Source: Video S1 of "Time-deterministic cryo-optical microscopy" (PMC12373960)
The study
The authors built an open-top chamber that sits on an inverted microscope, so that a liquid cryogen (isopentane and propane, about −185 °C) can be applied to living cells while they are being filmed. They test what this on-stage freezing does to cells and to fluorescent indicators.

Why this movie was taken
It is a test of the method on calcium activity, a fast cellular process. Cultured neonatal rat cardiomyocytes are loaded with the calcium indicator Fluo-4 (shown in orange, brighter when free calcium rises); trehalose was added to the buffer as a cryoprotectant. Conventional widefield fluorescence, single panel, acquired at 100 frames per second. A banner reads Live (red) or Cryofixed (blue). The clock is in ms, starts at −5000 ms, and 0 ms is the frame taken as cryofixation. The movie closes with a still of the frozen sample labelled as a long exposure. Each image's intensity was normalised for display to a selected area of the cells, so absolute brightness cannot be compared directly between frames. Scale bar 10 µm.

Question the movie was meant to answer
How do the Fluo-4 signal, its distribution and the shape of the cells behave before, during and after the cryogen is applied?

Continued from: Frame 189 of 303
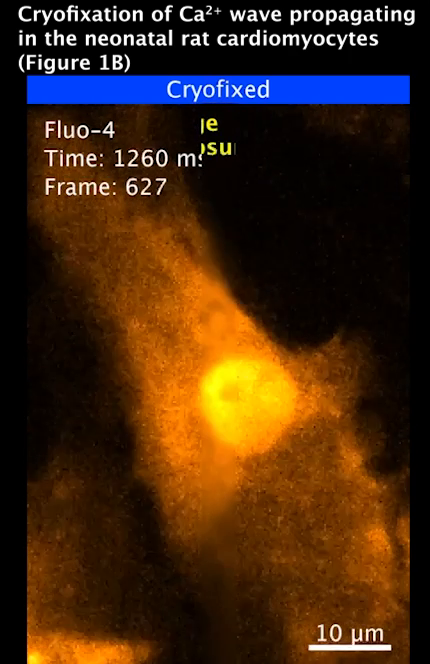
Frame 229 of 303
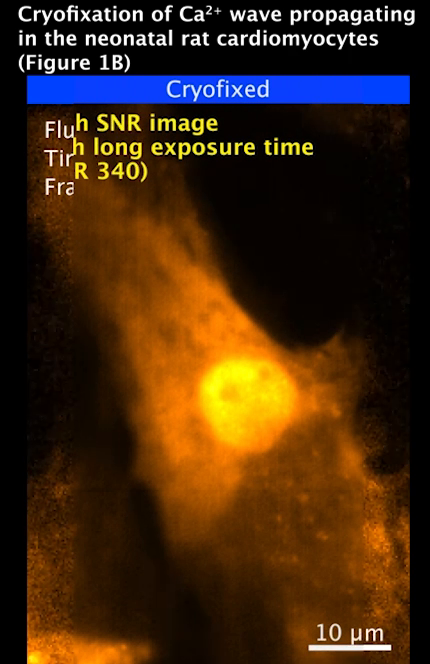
The cell stays arrested, and what changes is the detail in which its frozen calcium can be read. A long-exposure record progressively replaces the short-exposure one, while the parts not yet replaced show no renewed release, clearance or reshaping. Because nothing moves, photons can be collected for much longer, resolving a sharp oblique front from the nucleus toward the opposite cell edge.

Ahead of it, micrometre-scale bright spots emerge in inactive cytoplasm. They may be arrested local releases, but dye held in mitochondria or lysosomes is equally plausible without a time course. Dim streaks and ovals in the upper cytoplasm are probably organelles or vacuoles excluding dye, with ice damage less likely given the smooth outline. Two probable nucleoli are clear.

Inactive cytoplasm is only slightly dimmer here than in the frozen short exposures and still reads nearly half the activated level. Its gain in brightness on freezing was therefore not just noise in brief exposures, although display scaling cannot be excluded. The front keeps its place, but its contrast is roughly halved compared with the living wave.

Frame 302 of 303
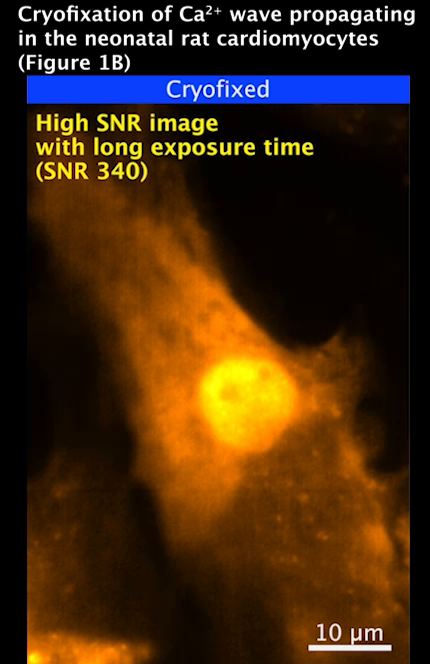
The cell remains locked mid-wave, and the completed long-exposure record now shows both ends of that wave. Fluo-4 is brightest in and around the nucleus, ends at the oblique front below it, and tapers toward the upper end, where clearance had begun before freezing. Release and recovery therefore seem to be preserved side by side, although thinner cytoplasm could add to the taper. This is one still image, so its constancy is not fresh proof of arrest. The better evidence is that the front stays sharp despite the long exposure, since continued spreading or pumping would have blurred it.

The newly revealed neighbour across the gap also contains micrometre-scale bright spots. Their presence in both cells tilts the interpretation toward dye held in organelles rather than arrested local releases. The broader bright patch on the lower margin is ambiguous: that stretch was already brighter than nearby cytoplasm between waves, so thickness could explain it as well as calcium caught there. Outlines look smooth, with no obvious rupture, but nanoscale ice damage would escape this resolution.

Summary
Neonatal cardiomyocytes store calcium in the sarcoplasmic reticulum. Here its release spreads as waves at roughly 45-60 µm/s with sharp, sustained fronts. This fits ryanodine-receptor clusters triggering one another, although the receptors themselves were not observed; a model of rat ventricular cells gives similar speeds for such a relay (PMC8706945).

Two waves already under way at −5000 ms met beside the nucleus and annihilated. Fluo-4 then faded in roughly the order of activation, probably through SERCA and sodium-calcium exchange, while the nucleus filled from its surroundings and cleared later.

A release at the upper end started at normal speed but stalled and faded between −3740 and −3300 ms, probably because recovery was incomplete. After local flashes along the margins, a second set of waves began from about −2840 ms, with three origins, and filled the cell by about −2040 ms. The cytoplasm was nearly clear by about −1340 ms.

A third wave was crossing the nuclear region at 0 ms. On both flanks its front stopped within about 60 ms and held its position through 1260 ms. The long-exposure image still shows its oblique front and the upper end that had been clearing.

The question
The movie answers partly: clearly for distribution, less so for intensity and fine structure. Before freezing, Fluo-4 rises and falls in moving waves (frames 1-151), and resting and peak levels repeat from cycle to cycle. After 0 ms the flank fronts move less than 1 µm and stop within about 60 ms, with about 1.5 µm of creep over the nucleus; they then stay put through 1260 ms (frames 151-189), whereas live notches closed within tenths of a second. The long-exposure image keeps a sharp front (frames 229-302).

Intensity is less faithfully kept: cytoplasm ahead of the front rises from about a fifth to nearly half of the activated level, mostly after the front has stopped. An effect of cold on the dye is possible but untested, and normalisation prevents absolute calcium comparisons.

Margins shift by no more than about half a micrometre during freezing. Outlines hold at this resolution, so nanoscale ice damage is untested. This is one recording without an unfrozen control.

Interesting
1. One stretch of concave margin near the nucleus seems to be a repeat release site. The first crescent was first seen there, and it flashed locally before the second round, was lit ahead of that round's wave and flickered twice more before freezing. Yet the second round's wave beside the nucleus began on the pointed margin about 12 µm away. The site may have fuller stores or more sensitive receptors, while launching a wave also needs recovered neighbours. Confidence in the repeated location is good, but low on the cause. Longer recordings, caffeine-release mapping and receptor staining would test this.

2. The nucleus fills from the side each wave reaches first and clears more slowly, with a time constant of roughly 0.6-0.8 s against about 0.25 s in the cytoplasm. In rat ventricular cells, nuclear transients also decay more slowly and appear driven mainly by diffusion through pores (PMC6373492). This could prolong nuclear calcium signals, perhaps affecting transcription. The nucleus also stays two to three times brighter than the cytoplasm at rest, so dye behaviour and thickness contribute. Nuclear-targeted ratiometric indicators and confocal imaging would help.

3. Release waves cross the living cell without clear shortening; margins move by about half a micrometre or less. Immature myofilaments, firm adhesion or an undisclosed contraction inhibitor could explain this, as could slow waves activating only part of the cell at once. In beating cells from the same study, Fluo-4 instead rises across the whole cell within about 50 ms. Confidence is high that no large shortening occurred, but low on the cause. Traction-force or sarcomere imaging during paced and spontaneous release would distinguish these.

